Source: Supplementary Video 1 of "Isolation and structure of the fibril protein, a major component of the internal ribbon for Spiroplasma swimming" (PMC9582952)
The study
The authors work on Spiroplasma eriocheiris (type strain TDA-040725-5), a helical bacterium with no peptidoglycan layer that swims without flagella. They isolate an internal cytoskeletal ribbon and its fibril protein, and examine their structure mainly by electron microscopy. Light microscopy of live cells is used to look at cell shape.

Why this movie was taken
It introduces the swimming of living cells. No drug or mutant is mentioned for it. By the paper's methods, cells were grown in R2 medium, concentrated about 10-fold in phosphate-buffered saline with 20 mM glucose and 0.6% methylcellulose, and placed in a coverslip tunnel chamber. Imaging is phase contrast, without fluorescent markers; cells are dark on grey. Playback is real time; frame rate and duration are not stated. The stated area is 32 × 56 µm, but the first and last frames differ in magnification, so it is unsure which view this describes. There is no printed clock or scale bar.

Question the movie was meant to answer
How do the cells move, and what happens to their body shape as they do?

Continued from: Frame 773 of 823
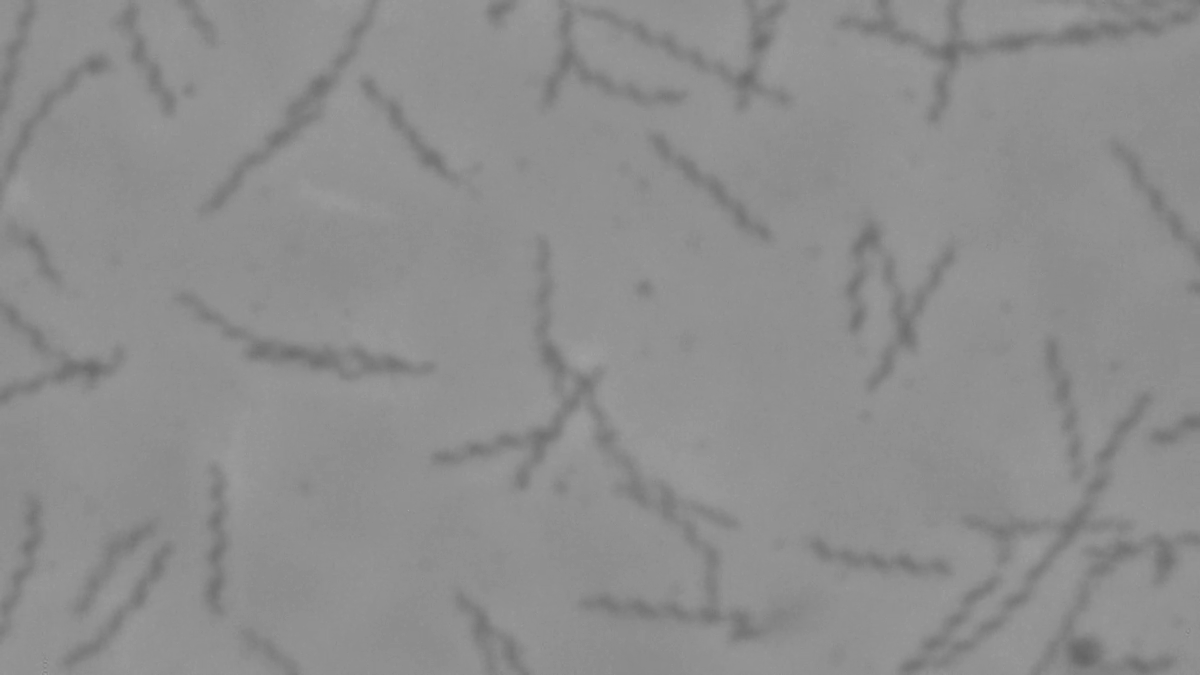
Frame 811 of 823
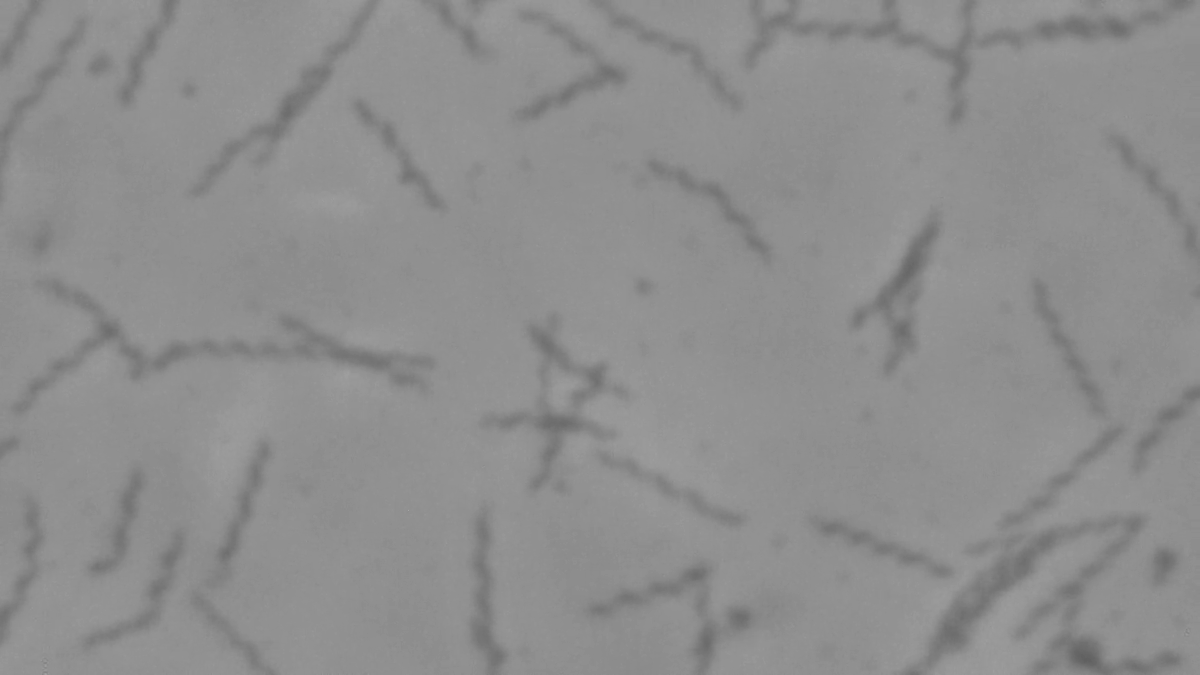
One isolated cell gives some of the clearest evidence for kink-driven swimming. The cell below the long left filament, straight at 783, is bent a quarter to a third from its upper tip at 785, near mid-body at 787, well below it at 789 and close to the lower tip at 791; the remaining hook vanishes by about 801. Its turns take on the opposite slant from the top downward. The body advances upward by about a third of its length, mostly before 793, turning by about 25 degrees, then slips back slightly. A single kink running opposite to travel fits.

Another isolated cell, above and right of centre, bends with little net travel. From 803 its turns slant oppositely on the two sides of a bend about a third from its upper tip that stays put to 811, so a twist boundary can stall.

Contacts keep being exchanged. At left, the two overlapping helices slide and splay apart, and by 798 one meets the edge pair, forming a longer chain. The central junction sheds its lower-right arm and folds into a tight knot by 792. Right of centre, the tip-joined cells close side by side by 805. At lower right, strands pack into a bundle while one member, sharply bent where it enters at 798, straightens clear by 805. Writhing probably drives both the joining and the release.

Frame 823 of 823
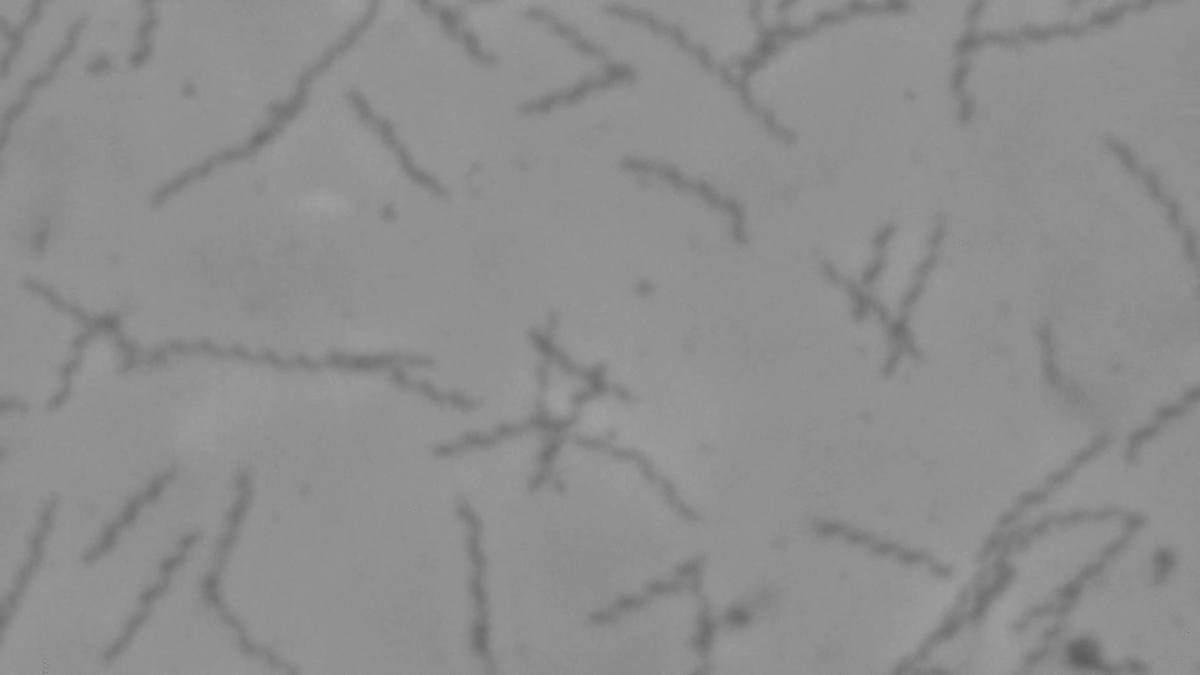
The cells end the movie as they began this view, bending, stepping and swapping contacts, and one adds a further kink sequence. The isolated cell above and right of centre is only gently bent at 815, with opposite slants of its turns still meeting about a third from its upper tip. From 817 the boundary moves down, reaching mid-body by about 819 and lying near the lower tip by 823 as the bend sharpens, while the body advances the other way by about a seventh of its length. That fits a stalled twist boundary resuming its run, here toward the rear.

Two neighbours at lower left lose sharp bends by 815 with little travel, so straightening need not give thrust. Beside them, two separate helices meet tip to tip by 815 and form a corner resembling a kink.

Right of centre, the packed group unfolds into at least three helices by 819–821. At upper left, overlapping cells slide into a longer, thinner chain, and the top chain parts around 819–821. Turns persist in resolved cells, so bodies bend, slide and separate while the ribbon maintains the helix.

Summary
Each Spiroplasma cell is a wall-less helix, held in shape by its internal ribbon of fibril protein and, from other work, MreB. In the lower-power view (frames 1–320), crowded cells wrote and bent independently, mostly travelled little apart from occasional quick steps, and remodelled a star-shaped cluster and branching networks. Frames 323–367 showed no readable cells, probably because the objective was changed. From 373, separate helical turns were resolved. At 375–383 an isolated cell's bend moved from its upper third to its lower tip and vanished as the body advanced the other way. Similar strokes followed in several other cells, lasting only a few frames and separated by rests. Across each of these clear strokes the turns came to slant the opposite way, with both slants present at once on either side of the bend in the best-resolved ones. One cell moved up at 415–423 and down at 453–457, its bend starting from the opposite end. Some other apparent kinks proved to be two touching cells, which parted. Through 823, cells met at tips, bundled, slid and separated while keeping their turns.

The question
The movie largely answers this. Cells move in short lengthwise steps of about a tenth to 0.4 of a body length, while a kink passes along the body opposite to travel and converts the helix from one slant to the other, most simply a change of hand. The best evidence is at 375–383, 413–425, 567–577, 697–707 and 783–801, with support at 381–393 and 817–823. Reversed travel went with a kink starting from the other end, as described elsewhere (PMC8432965). A switch does not always give travel: at 741–747 the slant reversed along one body with almost no displacement. The movie does not show which hand is left or right, body rotation, the ribbon or its proteins, so MreB-driven switching remains an inference. No frame rate is given, so speeds cannot be stated, and frequent contacts confuse many bends.

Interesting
First, a complete switch can leave a cell in place, while others give a third of a body length. Kinks may start from both ends and cancel, or be resisted by neighbours or the glass. I am confident of the pattern, not the cause. Track dilute cells at high frame rate, reading slant along the body, and vary surface coating and glucose.

Second, the same cell reversed when its kink began at the other end, and another turned by about 50 degrees during one stroke. Where kinks start and how far they bend the body may therefore steer the cell. I am confident of these cases, but few were seen. Mark the tapered tip and score starting end and turning angle in attractant gradients.

Third, two cells meeting tip to tip can imitate a kink (503–529), and side-by-side cells slide freely (the left filament, 715–811), so kink counts in crowded samples may be too high. I am unsure whether tips are specially sticky or methylcellulose crowds cells together. Mix two dye-labelled populations, vary methylcellulose, and score mixed contacts.

